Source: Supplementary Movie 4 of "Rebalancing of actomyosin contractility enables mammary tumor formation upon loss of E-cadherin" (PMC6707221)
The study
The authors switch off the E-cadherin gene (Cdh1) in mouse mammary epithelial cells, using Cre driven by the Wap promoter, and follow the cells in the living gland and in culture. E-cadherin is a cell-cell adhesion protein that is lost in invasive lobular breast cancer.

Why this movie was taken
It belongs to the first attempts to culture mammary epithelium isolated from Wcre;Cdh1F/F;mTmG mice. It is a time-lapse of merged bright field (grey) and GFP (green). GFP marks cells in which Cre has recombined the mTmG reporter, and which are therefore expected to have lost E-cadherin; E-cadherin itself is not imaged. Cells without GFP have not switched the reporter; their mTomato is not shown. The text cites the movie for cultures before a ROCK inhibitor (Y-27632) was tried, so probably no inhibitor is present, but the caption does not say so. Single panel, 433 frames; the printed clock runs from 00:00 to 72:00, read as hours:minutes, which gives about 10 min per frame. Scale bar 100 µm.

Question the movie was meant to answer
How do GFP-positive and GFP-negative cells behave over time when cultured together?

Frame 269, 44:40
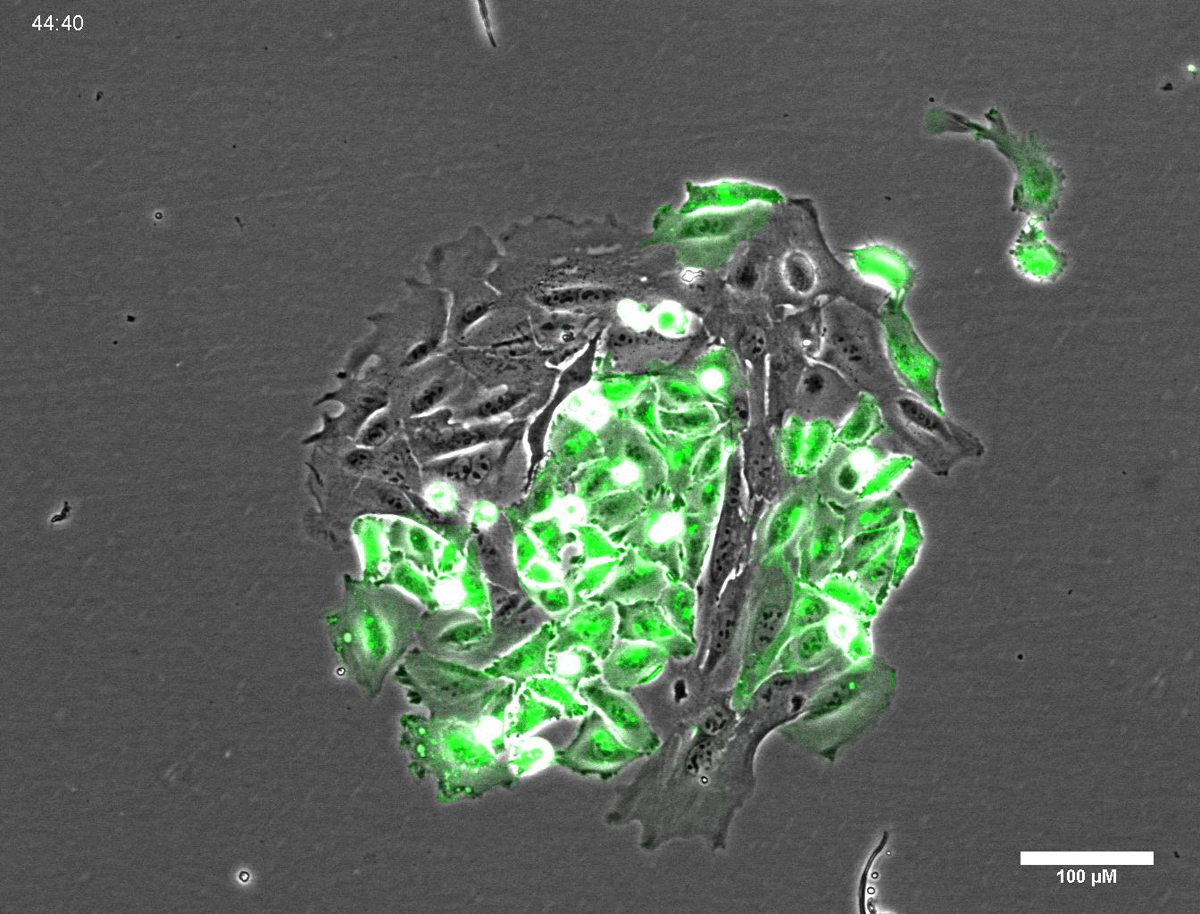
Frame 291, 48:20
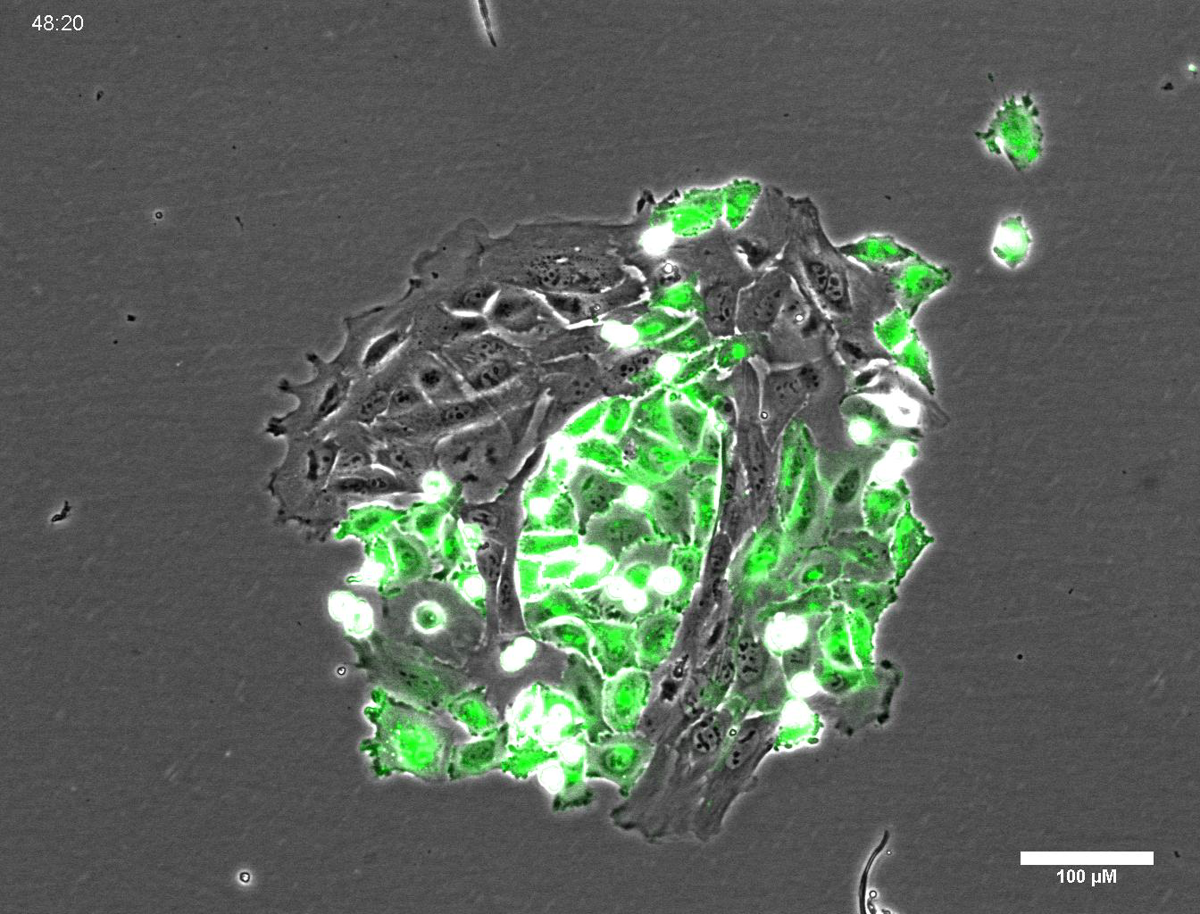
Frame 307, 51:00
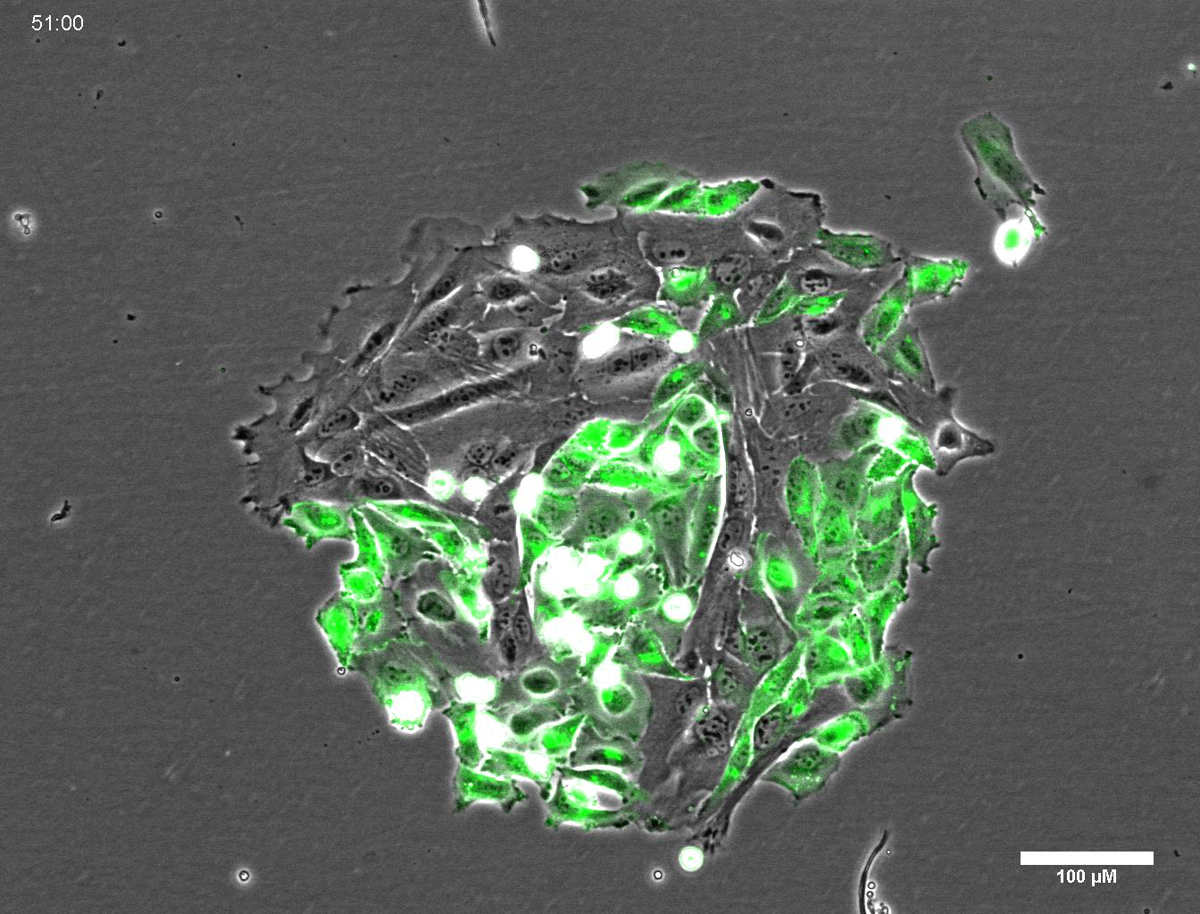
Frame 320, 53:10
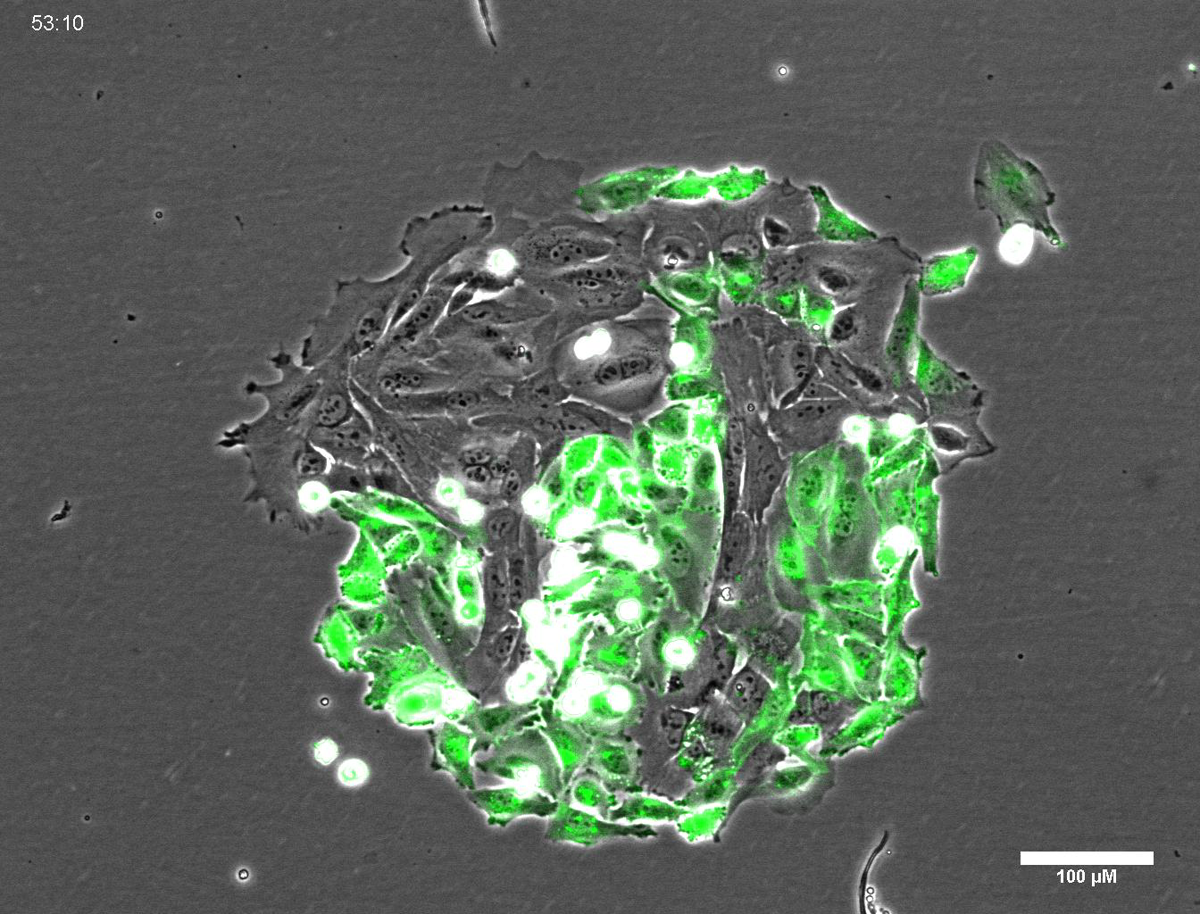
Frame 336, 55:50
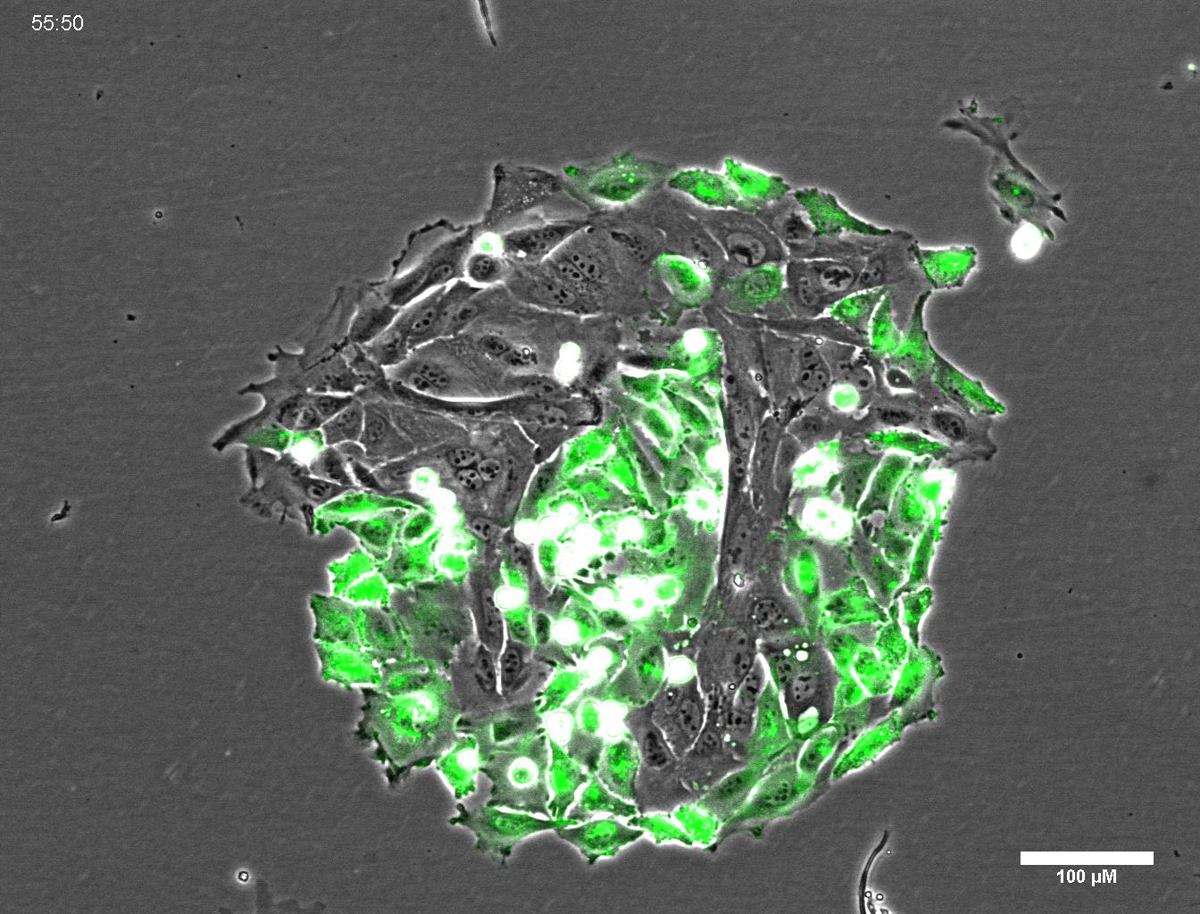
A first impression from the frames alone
GFP-positive cells proliferate and cohere first, then round up, pile on top and are shed while continuing to divide. Seen: GFP-positive cells spread, divide and form compact patches until about 33:00. From about 41:40 these loosen, bright balls build up mainly over GFP-positive regions, and some GFP-bearing bodies come off the rim, while GFP-negative cells mostly stay flat. Divisions still occur near 69:00. So the defect is neither failure to divide nor failure to attach at first; it looks like failure to stay spread. Known: E-cadherin junctions couple to and restrain cortical actomyosin. Inference: loss of E-cadherin may leave contractility poorly balanced against substrate adhesion, so cells are squeezed off. Crowding, ageing medium or a luminal versus basal lineage difference could do the same. E-cadherin and myosin are not imaged.

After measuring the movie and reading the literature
Some newly divided cells stay round on top
In one cultured island, cells marked as having lost E-cadherin spread and divided for about 40 hours, and in 13 of 25 later divisions that could be followed at least one daughter was still round 100 minutes after the mother rounded up.

The movie follows one island for 72 h. GFP marks cells expected to have lost E-cadherin, which is not imaged. The test that would decide cause, the same movie with intact Cdh1, does not exist here, so cause is untested. A display change at frame 145 limits measurement to frames 145-433.

The first reader's sequence is largely there. GFP patches spread and divide until about 40 h, after which their area levels off while GFP-negative area keeps growing. Round bodies rise over GFP tissue from 0.56 per 10,000 px (frame 246) to 2.3 (frame 294) and about 3 at the end; over GFP-negative tissue they rise more modestly, from 0.3 to 0.9. The bias survives threshold changes (ratio about 2-7) and exists from frame 146, so this is an increase at 43-49 h and not a new behaviour. Large-scale shedding was not seen.

The addition is about origin. Of 36 sampled ball births at frames 205-320, 25 were clear mitoses of flat GFP cells. In 12 of 25 both daughters flattened by about 70 min; in 13 of 25 at least one was still round at 100 min or later. In one resolved pair of neighbours, one division recovers, and the other does not while its footprint is closed.

Several results limit this. Tracing 24 balls backwards gave a clear mitotic start in only about 9. Some late daughters flattened eventually. Earlier divisions (frames 152-204) were late in about 1-3 of 15, p = 0.005-0.056 depending on unclear cases, but there is no rise within the later window (5 of 9, then 8 of 16). Three of three GFP divisions facing open or flat surroundings recovered, which fits crowding, although rim distance did not matter overall (p = 0.41). Scoring was unblinded. So late respreading after division is one source of the balls; whether it is the main one is open, and squeezing-off of interphase cells is not excluded.

The GFP-negative cells are a weak control: they look like another cell type, and at least one clearly divides flat, though another rounded and recovered.

The source paper already reports that GFP-positive cells detach after blebbing, cites this movie, shows a flat wild-type still, and tests contractility at length. The passages read do not connect the loss to division. Misoriented division after E-cadherin loss is known in kidney and prostate cells. Left as new is a division-linked part of the loss in this island, a new case of a known kind. Time-lapse of Wcre;mTmG cells at matched density, scoring respreading time, would test it.

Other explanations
1. Squeezing-off of interphase cells by contractility (first reader, and close to the paper's view). For: the paper's blebbing and pMLC data; about 15 of 24 traced balls without a clear mitotic start. Against: no unambiguous flat-to-ball event without division among 36 sampled births. About 40% as a major route; not excluded.
2. Crowding. For: density rises over the same period; 3 of 3 GFP divisions facing free substrate or flat GFP-negative neighbours recovered quickly (tracks 249, 273, 341). Against: distance to the rim does not separate late from recovered divisions (p = 0.41, 13 and 12), though 25 events could miss a moderate effect; wild-type GFP cells in Fig. 3a are dense and flat. About 40%.
3. Cell type: Wap-Cre marks luminal cells and the GFP-negative cells look like another type. For: one clear division carried out flat and one or two probable ones. Against: one GFP-negative cell did round and then respread within about 40 min (track 95). About 50% that this explains much of the GFP contrast.
4. Ageing medium or cell death: GFP-negative balls also rise, 0.29 to 0.93 per 10,000 px. About 15%; no viability dye.
5. Display artefact: under 5% for frames 145-433.

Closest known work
Nearest: PMC6707221 (source, opened): same cells, same detachment, contractility and rescue. Left as new: the link to division in part of the events (13 of 25), and about 40 h of spread, dividing growth before the build-up.
PMC6115016 (opened): Cdh1 deletion in mouse prostate luminal cells raises tilted and vertical divisions (40.0% against 14.2%) with multilayering; no late respreading in the passages read.
PMC5216124 (opened): loss of E-cadherin adhesion disrupts planar spindle orientation in MDCK; no round, unspread daughters in the passages read.
PMC10729819 (opened): disturbed cell-cell adhesion in MCF-10A alters spindle and daughter shape; by density and S100A11, not Cdh1 deletion.
PMC10632478 (opened): E-cadherin mutant cells extruded from monolayers; xz position, not tied to mitosis.
PMC5748979 (opened; contractility statement from its abstract): E-cadherin lowers cortical contractility in mitosis; its loss concerns centrosome clustering.
PMC10104879 (abstract only): reduced matrix adhesion and no spreading during mitosis; normal background.

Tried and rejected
Mitosis as the shown main source: not kept, since only about 9 of 24 traced balls had a clear mitotic start. A steady rise in late daughters: not kept, 5 of 9 then 8 of 16. Onset at 41:40: rejected; GFP bias is present from frame 146 and the step is at 43-49 h. Rim distance as determinant: no difference, small n. GFP-negative cells as E-cadherin control: rejected, other cell type likely. Ball colour as proof of GFP: impossible, highlights are clipped. Tracks over GFP-negative areas include drifted (569), older (312, 825) and no-origin (404) balls. Frames before 145 excluded.

